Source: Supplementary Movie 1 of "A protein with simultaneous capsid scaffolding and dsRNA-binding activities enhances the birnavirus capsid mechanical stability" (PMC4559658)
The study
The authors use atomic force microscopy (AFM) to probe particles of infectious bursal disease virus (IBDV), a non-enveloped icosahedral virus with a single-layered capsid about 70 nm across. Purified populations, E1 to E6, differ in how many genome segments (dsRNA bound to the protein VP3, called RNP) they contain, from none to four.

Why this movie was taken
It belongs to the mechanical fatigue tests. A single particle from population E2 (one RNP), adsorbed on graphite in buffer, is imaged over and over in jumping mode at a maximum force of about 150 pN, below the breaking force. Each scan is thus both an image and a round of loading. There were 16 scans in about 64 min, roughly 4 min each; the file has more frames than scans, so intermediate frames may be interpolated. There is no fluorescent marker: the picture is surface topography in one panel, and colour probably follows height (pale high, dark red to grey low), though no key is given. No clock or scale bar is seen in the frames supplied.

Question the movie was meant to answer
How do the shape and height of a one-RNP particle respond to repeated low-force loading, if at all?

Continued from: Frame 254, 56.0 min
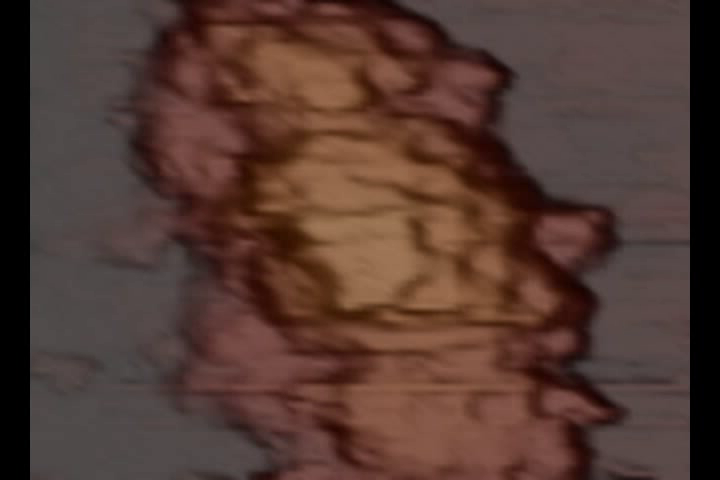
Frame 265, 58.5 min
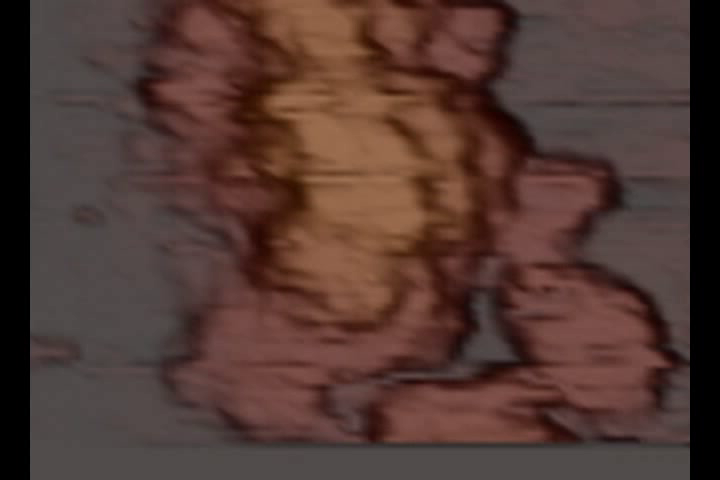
The wrecked capsid breaks apart further in one new round of loading, then that scan simply stays on display. The apron at the near end has split into low, flat pieces: graphite-level surface has opened on the side away from the original breach, while the part on the breach side stays attached around the core's tip. The scan-aligned step has gone and the apron is still low, so real spreading now looks likelier than a tip jump, although that step may have exaggerated the earlier drop.

The core has lost the near-end corner of its flank on the side away from the breach and narrowed there to a duller, tapering ridge, though bumps remain farther along that flank. Its packed protein is still yielding. A broad piece now lies outside the lost corner, touching the older lump, which suggests that the tip pushed material outward as contacts failed. These similarly low pieces could be sheets of still-linked VP2 trimers lying flat, but RNP cannot be excluded.

The straight lower edge probably marks the image limit after drift, so material beyond it may be missing from view.

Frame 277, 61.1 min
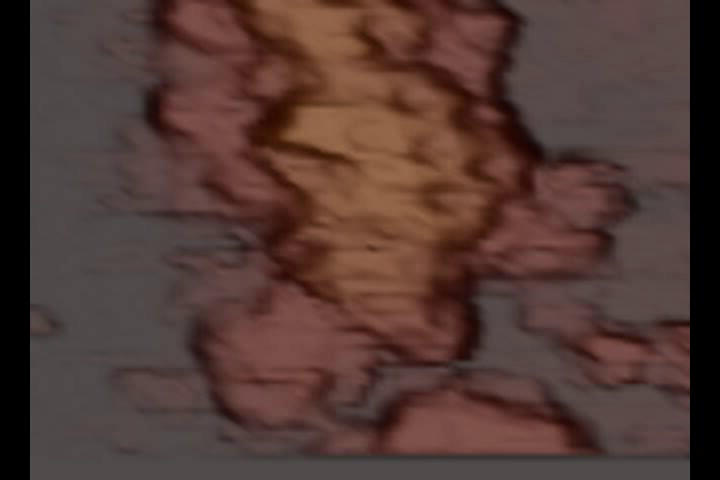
The wreck now loses its loosely held pieces faster than its core in one further round of loading, after which the same scan stays on display. The broad, flat piece outside the flank opposite the breach is gone, leaving graphite-level surface and smaller scraps farther from the core. Its outer end had almost reached the image edge and the scraps run out of view there, so part of it may have been pushed outside the image rather than broken up. The tip probably moved it, because flat VP2 with few neighbours has little holding it to the wreck or to graphite.

The older lump on that flank has split into two lobes, and the near-end piece on the breach side has rounded up and draws back from the core's tip. The largest near-end piece remains, now edged by a fainter, lower layer that could be thinner protein or RNP.

The core keeps roughly its tone and its small bumps on that flank. It tapers more sharply, though, and a slanted step cuts its breach side, suggesting that packed protein is still shifting.

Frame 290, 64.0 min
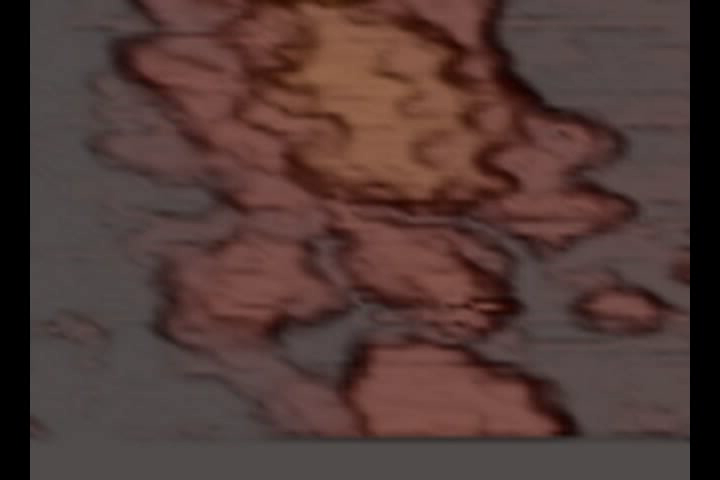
The wreck ends the test still coming apart along its weakest joints: in one further round of loading, the core sheds its near end, and that scan then stays on display. The tapering tip is now a low, flat, streaked piece, set off from the core by a furrow near graphite level and joined mainly at its breach-side corner. The furrow curves and runs obliquely at one end, so a tip jump is unlikely. VP2 contacts probably failed where the ridge was narrowest, letting that piece drop.

On the breach side, the slanted step has widened into a lowered shelf. The remaining core is slightly duller again, so it is probably still losing height, but it keeps rounded bumps; some packed protein, perhaps around RNP, still bears load. More of the largest near-end piece shows, probably because of drift.

Overall, this one-RNP capsid tolerated about seven recorded scans with its wall closed, then failed locally and progressively, as expected of mechanical fatigue. One particle cannot show how much RNP content matters.

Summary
The IBDV capsid is a single layer of VP2 trimers, and contacts between neighbouring trimers carry the load. With only one RNP and no inner shell, this particle's wall probably has little support from within. It kept a closed, high dome with ordered knobs through the early scans (0.0 to 16.2 min), as expected if it dented and sprang back elastically. At 21.3 min a small recess opened between two knobs on one shoulder. It became a notch by 24.1 min and spread by 26.6 min, and by 33.2 min the side wall lay near the graphite while the opposite knobs stayed ordered. Trimers at the rim, with fewer neighbours, probably gave way more easily. After 36.1 min the crown itself dropped; by 39.9 min the damage had reached the opposite shoulder and low debris spread. The top kept dulling to the end, consistent with height loss on a fixed scale. From 53.1 min the low mound split, and at 64.0 min a lowered core remained among flat pieces.

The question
This particle responds with a delayed, local and then general collapse. It keeps its shape at first (0.0 to 16.2 min), opens on one side (21.3 to 33.2 min), then loses its high crown (36.1 to 49.8 min) and fragments (53.1 to 64.0 min). The movie answers clearly for shape but only partly for height, which must be inferred from tone without a key. Bare graphite keeps its tone throughout, while the summit dulls very slightly over the first twelve scans, then abruptly in the next one, and more slowly later. The early trend could be slight settling, or tip or tilt changes; the abrupt drop is probably real height loss. The sequence fits fatigue, yet without unscanned neighbours, the control used for adenovirus (PMC3595926), it cannot exclude slow spontaneous disassembly. One particle also cannot show what RNP content contributes. In the paper's second movie, whose population is not given here, another particle opens at its roof but keeps a tall crescent of wall around a lower, filled interior, so scattering into flat pieces is not the only outcome. The file holds 21 distinct images rather than 16, so times and load counts are approximate. Repeated frames added no loading.

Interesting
First, failure began at one shoulder and spread from its edge while the opposite lattice held (21.3 to 33.2 min). A pre-existing defect or unsupported patch may have seeded it; in adenovirus, lost pentons seed cracks under similar fatigue (PMC3595926). I am fairly sure of the pattern, but not of the cause. Mapping starting sites against capsid symmetry axes in many particles, with faster AFM, would test this.

Second, a central mound outlasted the shell, although it kept losing tone slowly (49.8 to 64.0 min). RNP may hold the wreck together, or it may be packed VP2; my confidence is low. Comparing E1 to E6, with anti-VP3 labelling of the wrecks, could separate these.

Third, the late pieces are flat and similar in tone (58.5 to 64.0 min). The capsid may come apart as sheets of linked trimers rather than only as single trimers; in a related birnavirus, trimers interlock around the fivefold axes, and groups of two to five linked trimers occur beside single ones (PMC11853034). I am moderately unsure, since RNP or spread protein could look alike. Calibrated heights, compared with the VP2 layer's thickness, and anti-VP2 labelling would help.

